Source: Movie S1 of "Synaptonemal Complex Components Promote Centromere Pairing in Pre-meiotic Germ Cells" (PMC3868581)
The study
The authors examine how centromeres are organised in the nuclei of Drosophila female germ cells in the mitotic zone (region 1) of the germarium, at the tip of the ovary, before meiosis. There a germline stem cell (GSC) produces a cystoblast (CB), which divides four times with incomplete separation to give 2-, 4-, 8- and 16-cell cysts (cc).

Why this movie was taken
It is live imaging of intact tissue, to go with counts made in fixed germaria. Genotype CID::RFP/+; nos>Par1::GFP/+, used as wild type. Red: CID::RFP, centromeres. Green: Par1::GFP, the fusome, an organelle linking the cells of a cyst, whose shape is used to stage them (round in CBs, U-shaped in the 4cc, faint in the 8cc). Labels mark two GSCs, two CBs, a 4cc and two 8cc; an arrow points to centromeres in the 4cc. Spinning disc, single panel, projections of 7 slices 0.7 µm apart, one every 30 s; printed clock 00:00 to 07:00 (min:s). An enlargement of the 4cc is shown at 6:30. No scale bar is visible.

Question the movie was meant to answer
How do the centromere spots in these germ cells behave over several minutes, in number, position and spacing?

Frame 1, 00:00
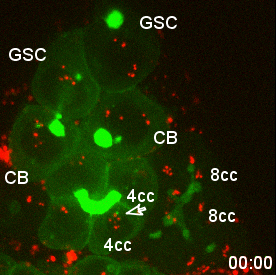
The germ cells at the tip of this ovary are at successive steps of one lineage: stem cells produce cystoblasts, whose incomplete divisions build cysts joined by ring canals and threaded by the fusome. Par1::GFP shows this series, with compact, roundish fusomes in the cystoblasts, a thick U joining the cells of the 4cc, and a faint branched fusome in the 8cc. CID, the fly CENP-A, marks centromeric chromatin. A diploid nucleus has eight chromosomes, so eight separate spots would mean that no centromeres are associated. About four could mean homologous pairing, and fewer would require clustering of non-homologues. Spot number alone does not identify partners, and the thin projection may miss centromeres.

Most labelled cells appear to be in interphase, since their CID spots are scattered within dark nuclear areas rather than aligned or segregating. The upper stem cell shows about six spots in two separated groups, and the right cystoblast about five, widely spread. In the 4cc, the arrowed nucleus holds about five close but resolvable spots beside the fusome, while CID in the 8cc is in tighter clumps. This suggests closer association as cysts mature, but these are different cells. The movie can test whether spots within one nucleus move, meet or separate over minutes.

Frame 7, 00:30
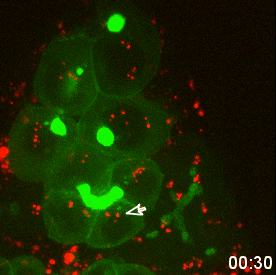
The centromeres of the arrowed 4cc nucleus change arrangement within 30 s: a loose ring of five or six CID spots gives way to two bright bodies and a fainter one, still on the side facing the fusome. Some centromeres may have drawn together, but the nucleus could also have turned or left some of them outside the imaged depth.

Depth clearly matters here. The sister cell on the upper right of the same cyst, which showed almost no CID, now has an arc of about six spots along one side of its nucleus, and its outline is sharper. Those centromeres most likely came into the imaged volume, since new ones would not form this fast.

The stem cell at the tip keeps its two separated groups, and the right cystoblast's spots stay widely spread, so no large-scale gathering is seen there. A rosette near the 8cc fusome now looks like a tighter clump, if it is the same nucleus. Persistence in later frames would support real association.

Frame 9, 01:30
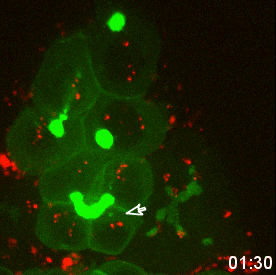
The centromeres mostly keep their neighbourhoods while shifting locally. In the arrowed 4cc nucleus, the two bright CID bodies of 00:30 loosen into four or five close spots at 01:00. By 01:30 they are again two bodies, one elongated, so the apparent gathering at 00:30 was not a lasting fusion. Small movements within a held group, or nuclear rotation, could explain this, because spots overlapping in the projection also look merged.

The lower-left sister supports the same reading: one blob resolves into about three spots beside a second group. The upper-right sister keeps its arc, and the left cystoblast a chain of about six, which tilts as a unit and suggests some nuclear rotation. In the right cystoblast, two neighbouring spots now look like one small doublet, but the wide gap to the opposite group persists.

A thin Par1 strand now runs from the left cystoblast's fusome into the upper-left stem cell. They are probably recent sisters not yet separated, their link having moved into the imaged depth.

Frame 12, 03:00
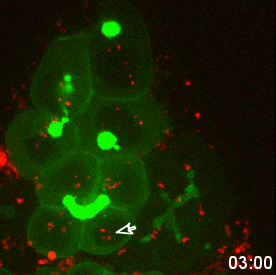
The centromere groups move through their nuclei largely as units, which fits turning of whole nuclei better than independent wandering. In the upper-right 4cc sister, the CID arc swings toward the fusome over 90 s and ends as a shallow U of about seven spots, so its members stay neighbours without merging. More than four resolved spots argues against every homologous pair being tightly joined in this nucleus.

In the arrowed nucleus, the group crosses to the side away from its lower-left sister, then returns toward mid-cell and opens into about four spots. The tightening seen earlier is again reversible. The right cystoblast's spots remain widely dispersed, and the tip stem cell's two groups stay apart.

A large Par1 body appears briefly in the upper-left stem cell at 02:00, joined to the left cystoblast's fusome, then fades to beads. It probably crossed the imaged depth, and supports the two being still-connected sisters.

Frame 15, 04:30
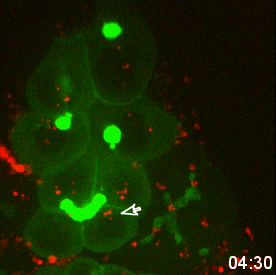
The arrowed 4cc nucleus carries its centromere group across to the fusome. Between 03:00 and 04:00, four mid-cell CID spots travel together toward the near arm of the Par1 U, covering about a third of the cell's width. They stay there at 04:30 as about three tight spots plus a fainter one. Joint travel without scattering favours rotation or displacement of the nucleus over independent diffusion. In later work on 8-cell cysts, microtubules grown mainly from the fusome, with dynein, turn nuclei [PMC7140621]; that is only a possible cause here.

All three sisters also bring CID near the fusome in this interval. The upper-right sister's arc lies closest at 03:30–04:00, the upper-left sister's small group closes in through 04:30, and the lower-left sister's last visible CID lies against the U before almost vanishing, probably out of the imaged depth. A shared tilt of the cyst could contribute. The upper-right sister then shows a compact group farther away at 04:30, so the sisters do not settle there together.

The right cystoblast's few visible spots stay far apart. The tip stem cell shows fewer spots, but still has one near its fusome and a doublet well away from it, so the two-group pattern persists.

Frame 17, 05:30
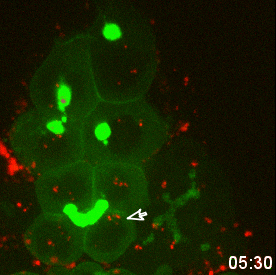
The arrowed 4cc nucleus holds its centromeres beside the fusome while their spacing changes. Three tight CID spots plus a fainter one open into a loose ring of about five at 05:00, then a short row at 05:30, all still by the near arm of the Par1 U. Gathering and loosening can therefore happen without the group leaving its place, though tilting of the nucleus could contribute.

Its sisters behave differently. The upper-right sister's compact group opens into an angled row farther from the fusome, and the upper-left sister's doublet also moves away after approaching it. The lower-left sister regains several scattered spots, which supports its earlier loss being one of depth.

The left cystoblast's chain shifts from beside its fusome to beneath it. The upper-left stem cell's large Par1 body returns, beaded to that fusome, strengthening the connected-sister reading; CID overlapping it need not mean contact. The tip stem cell and right cystoblast keep their spots well apart.

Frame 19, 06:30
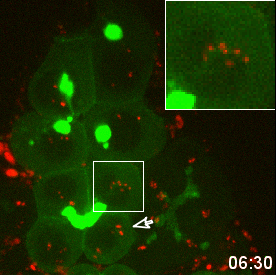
The upper-right 4cc nucleus now keeps most of its centromeres separate but close together. Its CID signal spreads from an angled row at 05:30 to a loose group of about six at 06:00, then an arc of about seven spots, enlarged at 06:30. With eight chromosomes, seven resolved spots leave room for at most one tight pair if all are in view, so most homologous centromeres are probably unpaired here. The compact group at 04:30 was not a lasting union, though tilting may also change how the arc projects.

The arrowed nucleus's main group swings along the nuclear rim away from the fusome, reaching the flank turned away from its lower-left sister as two bodies and a fainter spot. CID at the cell's far end brightens meanwhile; if it belongs to this nucleus, its centromeres are not all in one group, and some are probably turning into the imaged depth. The upper-left sister's brightest spot reaches the fusome as this group leaves, so these two movements are not in step.

Only two or three right cystoblast spots remain visible, too few to follow its spacing. The upper-left stem cell's large Par1 body disappears at 06:00 and is back at 06:30. Stem cell fusome shapes normally last tens of minutes or more [PMC8489027], so it probably left and re-entered the imaged depth.

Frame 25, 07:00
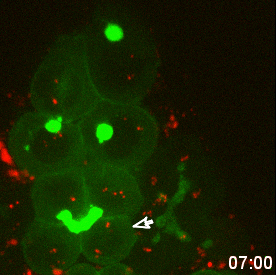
The arrowed 4cc nucleus brings its main centromere group back to the fusome within 30 s of being seen away from it. The two CID bodies and fainter spot on the nucleus's outer flank are replaced by one short, elongated body beside the near arm of the Par1 U. The CID at the cell's far end stays put, so if both belong to this nucleus, simple rigid rotation does not explain everything; local chromatin movement or an underlying cell could.

The upper-right sister's arc flattens to a row of about five spots, at much the same distance from the fusome. Two were probably lost to overlap or depth. The upper-left sister's brightest spot has left the fusome, confirming brief contact at most.

The stem cell joined to the left cystoblast again loses its Par1 body to a faint haze, probably through depth. Over seven minutes, then, the centromeres in the 4cc travel largely in neighbourhoods, bunching and loosening reversibly. The right cystoblast never gathers its visible spots into one group, but only two of them can still be followed. No labelled cell divides.

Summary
Germ cells at the ovary tip progress from stem cells to interconnected cysts. CID marks their centromeric chromatin, and Par1 marks the fusome, which threads through the cyst's cell connections. No labelled cell divided in seven minutes, so the motion belongs to non-dividing nuclei, most likely in interphase.

The arrowed 4cc nucleus changed from five or six loosely grouped spots near the fusome (00:00) to two bodies (01:30). Its group moved away by 02:30, returned to the fusome by 04:00, opened into a row (05:30), swung off along the nuclear rim (06:30) and came back (07:00). Its upper-right sister showed an arc at 00:30–04:00, a compact group at 04:30, then about seven spots at 06:30 and five at 07:00. All four sisters had CID near the fusome around 04:00; their groups then parted at different times. The right cystoblast kept its visible spots apart, though only two or three remained visible late on, and 8cc CID stayed in tighter clumps.

Neighbouring centromeres often travelled together, probably through nuclear rotation plus local chromatin movement. The force is unknown.

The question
The movie answers partly. Position is clearest: centromere groups shift across 4cc nuclei within minutes, as at 03:00–04:30 and 06:30–07:00. The route between frames is unseen; at the 300 nm/s reported for rotating germ cell nuclei [PMC7140621], a centromere could travel 9 µm in 30 s. Spacing fluctuates reversibly: the arrowed group bunches at 01:30 and opens at 05:30. Number is least certain. The arrowed nucleus's main group shows one to six bodies, but overlap, nuclear tilt and depth loss could cause this. Visible spots fall from about six to two or three in both the tip stem cell and the right cystoblast, with bleaching possible too. About seven spots in the upper-right 4cc nucleus (06:30) argue against stable pairing of all homologues there. Partner identity cannot be read from CID.

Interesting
1. Centromere groups in the four 4cc sisters all come near the fusome around 04:00, then separate out of step. Each nucleus may be turned by microtubules from the shared fusome, or a tilt of the whole cyst may bring them together in projection. I am moderately sure of group travel, less of rotation or coordination. Fast full-depth imaging with a nuclear envelope marker, with and without microtubule depolymerisation or dynein loss, would test this.

2. The upper-left stem cell and left cystoblast share a Par1 thread (01:30), with a large body on the stem cell side at 02:00, 05:30 and 06:30 but only haze at 04:30, 06:00 and 07:00. They are probably undivided sisters, fairly surely: in other work stem cells separate from cystoblasts only in the next G2 [PMC4312039], and fusome shapes mostly last tens of minutes to hours [PMC8489027], so depth best explains the disappearances. Full-depth imaging with a ring canal marker and photoactivated cytoplasmic GFP would show whether they still exchange contents.

3. A small Par1 body lies beside the right cystoblast's fusome at 00:00, is not visible at 01:30, touches it again from 02:30 and lies beneath it from 04:00 to 07:00. A separate Par1 dot also appears in the left cystoblast from 06:00. Cystoblast fusomes are known to fuse with a newly assembled Par1 body [PMC8489027]; here it could be that, or a fixed bud turning through depth, and I am unsure. Co-imaging a second fusome protein and bleaching the bud would test for exchange.

